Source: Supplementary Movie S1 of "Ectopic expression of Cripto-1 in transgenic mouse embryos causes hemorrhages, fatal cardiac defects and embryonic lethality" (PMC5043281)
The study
The authors made mice (RCLG) in which Cre removes a floxed mRFP-stop cassette, so that a ubiquitous CAG promoter drives human Cripto-1 together with luciferase. Crossing them to EIIa-Cre mice, which express Cre from the early embryo onward, switches the transgene on widely. They then study how the embryos and their hearts develop.

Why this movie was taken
It is the E12.5 recording in a series of isolated embryonic hearts filmed in vitro by time-lapse video microscopy (Nikon AZ-100) from E12.5 to E16.5. Two whole hearts lie side by side in one field: control (EIIa-Cre only) on the left, RCLG/EIIa-Cre on the right. The legend calls it DIC; the frames show pale hearts with reddish areas on a dark background. There is no fluorescent marker; colours are those of the tissue as filmed. No labels, clock or scale bar are visible, and frame interval and scale are not stated. The file has 147 frames, about 50 of them distinct.

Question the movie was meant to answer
Does each heart beat at E12.5, and how does any movement compare between the two?

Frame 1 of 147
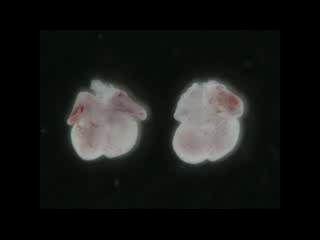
Both genotypes have built a recognisable four-chambered heart by E12.5: paired atrial appendages sit above two rounded ventricles, and a notch at the apex marks the groove where the septum divides them. In the control, a pale stump between the atria is probably the cut outflow tract.

In mouse hearts of this age, pacemaker cells near the venous inflow fire spontaneously. Gap junctions carry the action potential through the atria, it is delayed at the atrioventricular canal, and it then spreads through the ventricles, where calcium entry and release drive actin-myosin shortening. Because this rhythm is intrinsic, an isolated heart can keep beating without nerves or circulation.

Cripto-1 is a membrane-anchored Nodal co-receptor that normally acts early, including in cardiac specification. The experiment asks whether keeping it on widely leaves the myocardium able to beat.

At this moment both control atria hold residual blood, as do patches of ventricle. In the transgenic heart blood is concentrated in one atrium while the other is pale, which could reflect uneven emptying or simply drainage during dissection. The ventricles are similar in size, so gross chamber formation has not failed. A single frame cannot show whether either heart is contracting.

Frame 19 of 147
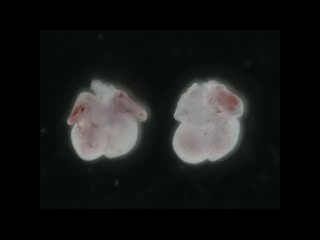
The control heart beats twice early in this interval and then falls quiet. At frames 3 and 6 its blood-rich atrium squares its shoulder and its dark blood thins, the opposite appendage draws inward and upward, and both ventricular apices and the notch rise; each change reverses in the following views. Reversible reshaping of several chambers argues against drift and fits a pacemaker firing, with the impulse spreading through coupled myocytes.

The ventricles probably shorten themselves. Their apices rise by about 3% of ventricular length, while the small vessels near the atrioventricular groove swing sideways with the atria but hardly rise. Atria hauling on passive ventricles should lift the base at least as much as the apex, although tilting toward the camera could mimic some shortening.

From frame 11 to 19 five successive views show only slight settling, so the heart pauses, unless beats fell between views; the frame interval is unknown.

The transgenic heart keeps its outlines and trapped blood fixed through both beats, with no movement even a tenth as large as the control's. Slower or much weaker beating remains possible.

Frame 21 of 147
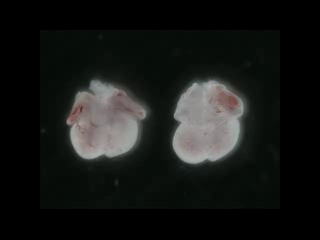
The control heart contracts for a third time, ending the pause. The upper shoulder of its blood-rich atrium changes from a smooth curve to a squarer, outward-pushed contour and the dark blood within it narrows, as an atrial wall squeezing its contents would do, while the opposite appendage's tip draws inward and upward. Pacemaker cells have probably reached threshold again after a long diastole, and calcium is rising in the coupled myocytes.

Both ventricular apices and the notch between them rise, most under the blood-rich atrium, while ventricular width barely changes. The vessels near the atrioventricular groove shift sideways with the atria but rise only about a quarter as far as the apex. That graded rise again favours shortening of the ventricular wall over passive rocking. Atria and ventricles are all strongly contracted in this one view, so their order cannot be read.

The transgenic heart, in the same field, keeps its outlines and trapped blood unchanged. Its stillness could still be a pause between beats.

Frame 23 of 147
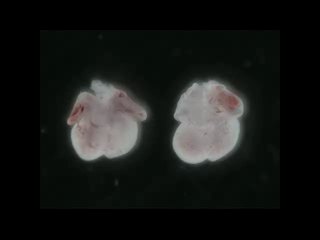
The control heart relaxes back toward its resting shape, completing a third contraction-recovery cycle. The shoulder of its blood-rich atrium rounds off again, the dark blood inside broadens, the opposite appendage extends at its tip, and both ventricular apices and the notch drop back. Drift or a knock would not readily reshape several chambers and then reverse. Underneath, calcium is probably being pumped back into the sarcoplasmic reticulum and out of the myocytes, releasing actin-myosin so that the stretched walls recoil.

The apex drops several times farther than the base of the ventricles, so the ventricular wall itself lengthens again, as expected when its own myocytes relax. Atria and ventricles recover within the same step, so the conduction order is unresolved.

The transgenic heart shows no matching deformation through this cycle, though a slower rhythm remains possible.

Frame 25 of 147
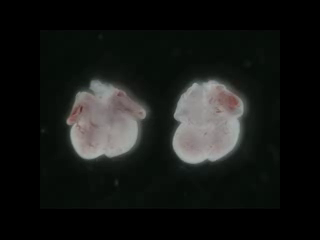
The control heart contracts a fourth time, only two distinct views after the third, so its activity looks rhythmic again. The blood-rich atrium regains its squared shoulder, the blood inside narrows and the opposite appendage tip draws inward, much as at frame 21. A repeated pattern like this suggests that pacemaker cells are firing again and raising calcium in coupled myocytes.

Both ventricular apices and the notch between them rise, most under the blood-rich atrium. The ventricles do not narrow, and one outer wall even moves slightly outward, but the base near the atrioventricular groove again rises much less than the apex. Lengthwise shortening by the ventricles' own myocytes fits this best; some tilting of the heart could add to it. The outflow stump and groove also shift sideways, so part of the motion is displacement of the upper heart.

The transgenic heart again keeps its outlines and trapped blood unchanged, making a chance pause somewhat less likely, though a much slower rhythm is still possible. With so few distinct images per beat, the control's rate can't be read.

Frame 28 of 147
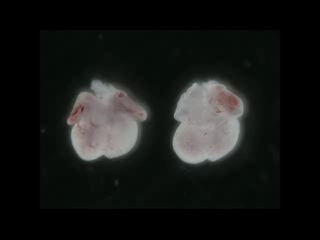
The control heart relaxes from its fourth contraction. The blood-rich atrium's shoulder rounds off, its dark blood broadens, the opposite appendage's tip extends outward and downward, and the outflow stump shifts back. The repeat suggests that the atrial myocytes are clearing calcium and recovering excitability between spontaneous firings.

The ventricles recover in the same step: both apices and the notch drop, while the outer wall that had bulged outward settles slightly inward. Their base moves back mainly sideways, so the ventricles themselves lengthen. Relaxation of lengthwise-shortened ventricular muscle explains this better than release of an upward pull, which would have let the base drop as far as the apex.

Contracted and relaxed shapes have alternated across almost successive distinct images since frame 21, so intermediate phases, or whole beats, may be missed.

The transgenic heart shows no matching change through this cycle, and its atrial blood stays in place. Coordinated beating at the control's visible amplitude now looks less likely there, but weak or infrequent contractions are not excluded.

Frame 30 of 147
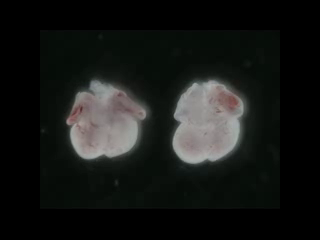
The control heart contracts a fifth time, repeating the earlier pattern. This makes a regularly firing pacemaker, with the impulse spreading between coupled myocytes, the likeliest driver. The blood-rich atrium squares its shoulder again and its dark blood narrows slightly, while the opposite appendage draws its tip inward and upward and the outflow stump shifts sideways.

The ventricles shorten lengthwise but do not narrow. Both apices and the notch rise, most under the blood-rich atrium, where the outer wall again edges outward. Here the apex below that atrium has risen almost as far as at frames 21 and 25, while the opposite appendage has drawn in only about three-quarters as far. The ventricles are thus not simply following that atrium, which supports active shortening of their own.

Contraction has alternated with relaxation in five successive views. That regularity supports a rhythm, but sampling this sparse could hide extra beats.

The transgenic heart again holds its shape and atrial blood through this control contraction, so beating of similar strength and rate looks increasingly unlikely there.

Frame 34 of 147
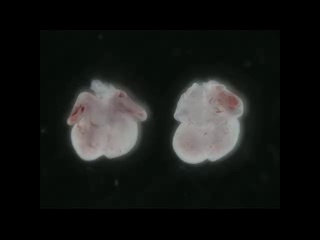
The control heart relaxes from its fifth contraction, and this time the recovery is caught partway, not as a single jump. In the intermediate view both atria are still about half contracted, while the ventricular apices have already come more than halfway back. By the end, the shoulder of the blood-rich atrium is rounded, its dark blood broader and the apices and notch lower. A graded return fits falling calcium and progressive cross-bridge detachment, with elastic walls recoiling.

The ventricles therefore let go somewhat ahead of the atria, whereas at the start of this interval they were at least as contracted as the opposite appendage. Passive ventricles hung from the atria should keep step with them, so this shifting relation points to separately timed contraction of the chambers. The differences are small, and one intermediate view cannot give a conduction order. It also shows that the clean alternation seen earlier partly depended on when the images were taken.

The transgenic heart still holds its outlines and atrial blood through the whole recovery, so no beat of comparable strength appears there.

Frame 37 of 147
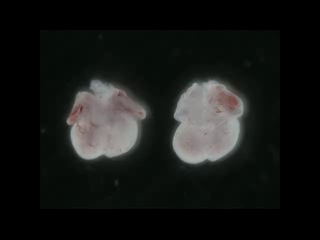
The control heart contracts for a sixth time, and the deformation repeats so closely that the same tissue is probably being activated by the same route on each beat. The blood-rich atrium squares its shoulder and narrows its dark blood, the opposite appendage draws its tip inward and upward, and the outflow stump shifts sideways. The blood-rich appendage's tip shifts along with them, but less than its shoulder, so this is reshaping of the heart and not simply displacement.

Both ventricular apices and the notch rise, most under the blood-rich atrium. The ventricles are caught only about three-quarters as shortened as at their strongest, while the opposite atrium is nearly fully contracted, the reverse of frame 30. That changing relation again suggests separately timed shortening of the atria and ventricles. The ventricles still do not narrow, and blood stays in the atrium, so effective pumping is not evident.

The transgenic heart remains unchanged through this contraction, in keeping with absent or very weak, infrequent beating. Its stillness does not show whether pacemaking, conduction or contractility is at fault.

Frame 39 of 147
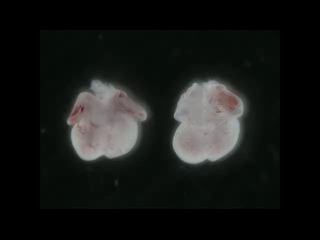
The control heart relaxes from its sixth contraction, completing another cycle. The blood-rich atrium's squared shoulder becomes a smooth curve again and its dark blood broadens, while the opposite appendage's tip swings outward and downward and the outflow stump shifts back. As calcium falls in the atrial myocytes, the walls probably recoil and let the same trapped blood spread out. The blood returns much as before, suggesting that each beat mostly squeezes it within the chamber and ejects little.

The ventricles lengthen again: the apex beneath the blood-rich atrium drops most, the other apex and the notch somewhat less, while the base near the atrioventricular groove drops only about half as far as the apex. Shortening and recovery are thus greatest toward the apex, away from any atrial pull, as expected if ventricular muscle is doing the work.

The transgenic heart keeps its outlines and atrial blood unchanged through this cycle, which adds to the evidence against comparable beating without identifying the cause.

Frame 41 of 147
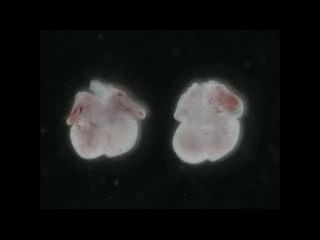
The control heart contracts a seventh time, so its pacemaker is probably still driving it without obvious fatigue. The blood-rich atrium squares its shoulder and its dark blood thins, while the opposite appendage draws its tip inward and upward, as expected when coupled atrial myocytes shorten together.

Part of this movement is carriage of the heart: the outflow stump, both appendage tips and the outer wall beneath the blood-rich atrium all shift the same way. The far ventricular wall stays nearly fixed, however, so the heart also deforms. The apex below the blood-rich atrium rises by about 3% of ventricular length, the other apex and notch less, and the base least, while the ventricles widen by under 1%. A gradient that grows toward the apex favours shortening of the ventricular wall itself over a pull from the atria above, though some tilt may contribute.

The transgenic heart keeps its outlines and atrial blood unchanged through this beat too.

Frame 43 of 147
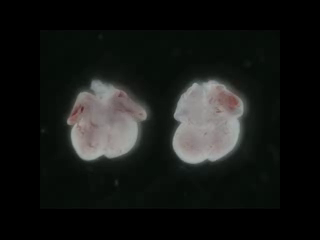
The control heart relaxes from its seventh contraction, so the atrial myocytes are still recovering between firings. The blood-rich atrium's shoulder rounds off and its dark blood broadens as the wall slackens, while the opposite appendage extends outward and downward. The outflow stump and the blood-rich tip shift back with them, so the carriage of the heart seen at frame 41 reverses too.

The ventricles lengthen and narrow slightly: the apex below the blood-rich atrium drops most, the other apex and notch less, the base least, and the outer wall on that side settles inward while the far wall stays put. A ventricle recovering from a strong circumferential squeeze should widen instead, so the shortening that is being undone was mainly lengthwise and weak. The change in width is much smaller than the change in length, and depth is not seen, so neither ejection nor filling can be judged.

The transgenic heart again keeps its outlines and atrial blood unchanged, showing no comparable beat.

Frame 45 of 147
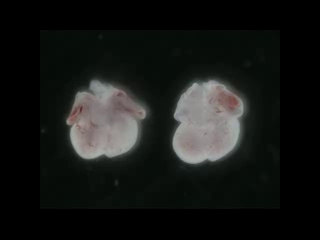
The control heart contracts an eighth time, and the opposite atrium now gives clearer evidence of its own contraction. Its appendage draws inward and upward and also becomes slimmer toward the tip, while its small pool of blood stays visible there. Carriage alone would not slim a chamber, so myocytes in this wall are probably shortening too. The blood-rich atrium squares its shoulder and its blood thins in the same step, consistent with one impulse reaching both atria, although any delay between them is unresolved.

The ventricles shorten again: the apex below the blood-rich atrium rises most and the outer wall there moves outward, while the far wall stays put and the base near the groove rises little. This repeats the apex-weighted, mainly lengthwise shortening seen before, without a strong squeeze across the chambers.

The transgenic heart keeps its outlines and atrial blood unchanged through this beat.

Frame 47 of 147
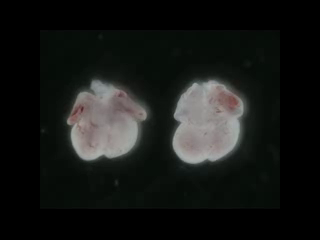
The control heart relaxes from its eighth contraction, and the opposite atrium's recovery supports local shortening of its own wall. Its appendage extends outward and downward and becomes fuller and blunter toward the tip, reversing the slimming at frame 45, with the small tip pool visible in both phases. The blood-rich atrium rounds its shoulder in the same step and its dark blood broadens slightly, as expected if calcium is falling in both atrial walls.

The ventricles lengthen and narrow slightly. The apex below the blood-rich atrium drops most, while the far wall stays nearly fixed and the base moves mainly sideways, as expected when lengthwise-shortened ventricular muscle relaxes. Neither atrium is quite back to the shape held at frame 39, so a little tension may remain, or recovery was caught just before its end.

The transgenic heart keeps its outlines and atrial blood unchanged, with no comparable beat through this cycle.

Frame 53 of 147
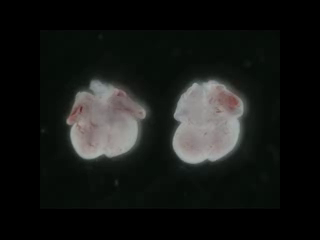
The control heart contracts a ninth time after being relaxed in two successive views, so its pacemaker is still firing. The rest could be a longer diastole, as spontaneous depolarisation in the pacemaker cells creeps back to threshold. But the gap between visible contractions is about twice that between the two preceding ones, so a beat between the two relaxed views could have gone unsampled; I would not call this a dropped beat or slowing.

The contraction follows the earlier route: the blood-rich atrium squares its shoulder and thins its dark blood, while the opposite appendage draws inward and upward. The apex below the blood-rich atrium rises most and the outer wall there edges outward, while the far wall stays nearly fixed and the base rises least. The ventricles again shorten lengthwise without narrowing, best explained by weak shortening of their own.

The transgenic heart keeps its outlines and atrial blood unchanged through both the rest and this beat.

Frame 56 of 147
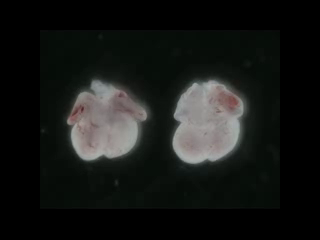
The control heart relaxes from its ninth contraction, returning to much the same resting shape as after earlier beats. The blood-rich atrium's squared shoulder becomes a smooth curve and its dark blood broadens, while the opposite appendage extends outward and downward with a fuller tip. The blood near that appendage's base also looks slightly rounder, adding modest support for local wall relaxation there and not just carriage. As calcium falls, cross-bridges probably detach and the atrial walls recoil around blood that has mostly stayed inside them.

The apex below the blood-rich atrium drops most, the other apex and notch less, and the outer wall on that side settles inward while the far wall hardly moves. The base drops least, so the ventricles themselves lengthen as their muscle relaxes.

The transgenic heart keeps its outlines and atrial blood unchanged, so this cycle too has no visible counterpart there.

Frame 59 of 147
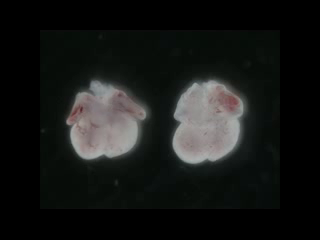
The control heart contracts a tenth time, and the chambers are caught out of step. The blood-rich atrium squares its shoulder and narrows its dark blood, and the apex below it rises, both to about four-fifths of their strongest, while the opposite appendage has drawn in only about half as far. At frame 37 the opposite atrium was nearly fully contracted with the ventricles behind it. Ventricles merely tugged by the atria would keep a fixed relation to them, so this difference supports separately timed contraction, with the impulse reaching ventricular muscle. Whether the opposite atrium is late to contract or already letting go cannot be told from one view.

The outer wall below the blood-rich atrium edges outward, the far wall stays nearly fixed and the base hardly rises, so the shortening is again lengthwise and strongest toward the apex. Spacing between visible contractions remains uneven, so neither a rate nor an arrhythmia can be inferred.

The transgenic heart keeps its outlines; its atrial blood looks slightly changed, but without wall movement this is a refresh of the image, not filling.

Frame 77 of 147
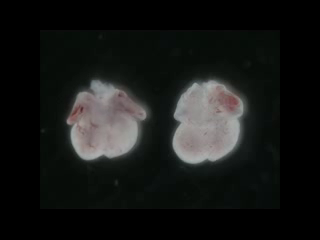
The control heart relaxes from its tenth contraction and then contracts three more times, ending this interval still partly contracted. At frame 65 and again near frame 75 it is caught at roughly half strength or less, and at frame 71 more strongly; between them, at 63, 69 and 73, it is relaxed or nearly so. The blood-rich atrium sharpens its shoulder and the opposite appendage draws in each time, so the pacemaker is still firing. The smaller deformations may simply be beats caught partway, so I would not infer weakening.

The chambers again differ in phase. At frames 65 and 71 the atria are about three-fifths to four-fifths contracted while the ventricular apex below the blood-rich atrium has risen only a third to a half as far as at its strongest. At frame 75 that apex and atrium are about half contracted while the opposite appendage has drawn in only about a quarter as far. This is hard to explain by atria dragging passive ventricles, and fits separately timed activation of the chambers.

The transgenic heart keeps its walls and atrial blood in place throughout. That makes slow, infrequent beating somewhat less likely, though brief or very weak twitches could go unsampled.

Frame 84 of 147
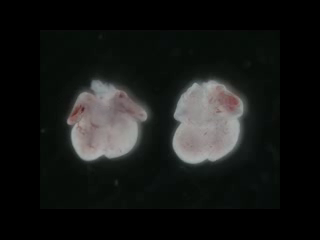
The control heart finishes relaxing from its thirteenth contraction and shows no new one. Its blood-rich atrium loses the last squareness of its shoulder and the dark blood broadens, while the opposite appendage's tip extends and the ventricular apices drop. By frame 79 it has regained the resting shape seen between earlier beats, but it does not stop there: in the next two views the appendage reaches a little farther and the apices sit lower still, by roughly a fifth to a third of a beat's movement.

This slow extra lengthening fits a longer diastole, with calcium falling further and residual tension leaving the walls than closely spaced beats allowed, while pacemaker cells probably drift back toward threshold. Slow settling of the heart in its dish could contribute. A short beat could still have fallen between views, so the quiet does not establish slowing.

The transgenic heart remains unchanged. While the control is not contracting, that adds little evidence of a difference: one resting view looks the same as a heart that cannot beat.

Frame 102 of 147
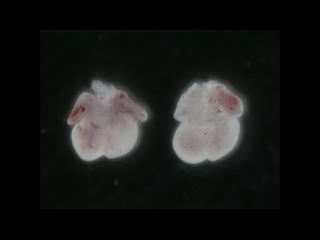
The control heart stays relaxed through this whole interval, extending the quiet that followed its last contraction. It is not quite still: the opposite appendage goes on extending, the shoulder of the blood-rich atrium recedes and the apices sink, adding up to roughly a fifth to a third of a beat's movement and slowing as it goes. The direction is largely that of relaxation, and the transgenic heart beside it does not follow, so the camera has not moved. Residual tension may still be leaving walls that did not fully relax between closely spaced beats, although slow settling of this heart could look similar.

Earlier contractions showed up in many views, so missing every one here would take repeated bad timing. A real pause is now likelier than I allowed at frame 84, though sampling in step with the rhythm could still hide beats. With the pause before frame 21, this suggests beating in bouts, perhaps because pacemaker cells are cooled or stressed in isolation and reach threshold unreliably.

The transgenic heart is unchanged. Since even the control can apparently fall quiet this long, the transgenic heart's stillness could be a longer pause, which tempers my frame 77 remark about infrequent beating.

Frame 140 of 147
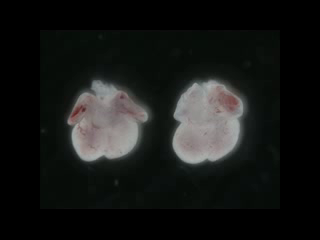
The control heart stays in diastole through this stretch too, so the pause that followed its last contraction before frame 84 now lasts almost to the end of the recording. Its blood-rich atrium keeps a rounded shoulder, the dark blood looks slightly broader, the opposite appendage remains extended and neither apex lifts. The slow creep continues at a lower pace: the outflow stump, both atria and the ventricular walls edge the same way, by slightly different amounts. That is mostly settling of the heart, perhaps with a last little slackening of its walls, and nothing in it resembles a beat.

This strengthens the case for beating in bouts: the atrial pacemaker has probably stopped reaching threshold, perhaps through cooling, energy depletion or ionic stress in isolation. Block of the impulse on its way into the atria would look the same, and sparse sampling could still hide brief beats.

The transgenic heart also keeps its walls and atrial blood in place. Its informative stillness remains that during the control's active bouts. Here both are quiet, so this interval does not separate the genotypes or tell a non-beating heart from a paused one.

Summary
Both hearts had formed paired atria and two ventricles by E12.5. In such hearts, pacemaker cells fire spontaneously, gap junctions spread the impulse, and calcium drives myocyte shortening. The control heart showed this intrinsic activity. It contracted at frames 3 and 6, paused from about frame 11 to 19, contracted again at frames 21, 25, 30, 37, 41, 45, 53 and 59, and then, more weakly or caught partway, at 65, 71 and 75: thirteen visible contractions. On each, the blood-rich atrium squared its shoulder and thinned its blood, while the opposite appendage drew inward. The ventricular apices rose by up to about 3% of ventricular length while the base near the atrioventricular groove rose far less, so the ventricles probably shortened themselves, lengthwise and weakly. They never clearly narrowed, and blood mostly stayed in the atria, so effective pumping was not evident. From about frame 79 to the end the control did not contract, and slowly lengthened and settled. The transgenic heart kept its walls and atrial blood in place throughout. The unknown frame interval prevents any rate estimate, and sparse distinct images may hide beats.

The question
The movie answers this partly. The control heart beats: repeated, reversible reshaping of several chambers from frame 3 to about 77 shows it, for example contracted at 41 and relaxed at 28 and 56. Atrial contraction is clear; ventricular contraction is likely, because the apex moves far more than the base and the ventricles do not keep step with the atria. The transgenic heart shows no visible beat through those thirteen contractions in the same dish, and any wall movement there is less than a tenth of the control's. Frames 79-147 do not separate the genotypes, because neither heart contracts. Very weak, brief or infrequent transgenic beats are not excluded. In the companion recordings at E13.5 to E16.5 the control hearts also move and the transgenic ones stay still, so the difference is not peculiar to this pair. With one heart per genotype in each recording, the movies cannot establish permanent inability, or separate Cripto-1 from greater sensitivity to isolation.

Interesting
The control chambers are not in lockstep. At frames 59 and 75 the blood-rich atrium and the apex below it are well ahead of the opposite appendage, whereas at 37 and 71 the opposite atrium is ahead of the ventricles. Passive ventricles dragged by the atria should not do this, so the impulse probably reaches the ventricles, with staggered timing. I am moderately sure of the pattern and unsure of the order. Optical maps of other E12.5 mouse hearts show separate ventricular breakthroughs on each side of the septum (PMC6331446). High-speed voltage and calcium mapping would give the sequence here.

The control beats in bouts, and after the last one its appendage and apices creep past the resting shape held between beats at 28 or 56, fast at first and then slowly. Relaxation may be incomplete between closely spaced beats, or the heart may be settling; the transgenic heart does not follow, so it is not camera drift. The pause itself is likely, its cause unknown. Temperature-controlled, high-speed recording with pacing would test both.

The transgenic heart is still, yet has well-sized chambers. Loss of embryonic cardiac contractility can kill mouse embryos by E10.5, as in calcium-channel beta2 mutants (PMC2365960), so this heart probably beat earlier, and its stillness may be recent or due to isolation. This is an inference. In utero Doppler ultrasound, then calcium imaging and pacing of several isolated hearts per genotype, would distinguish absent pacemaking from failed contraction.

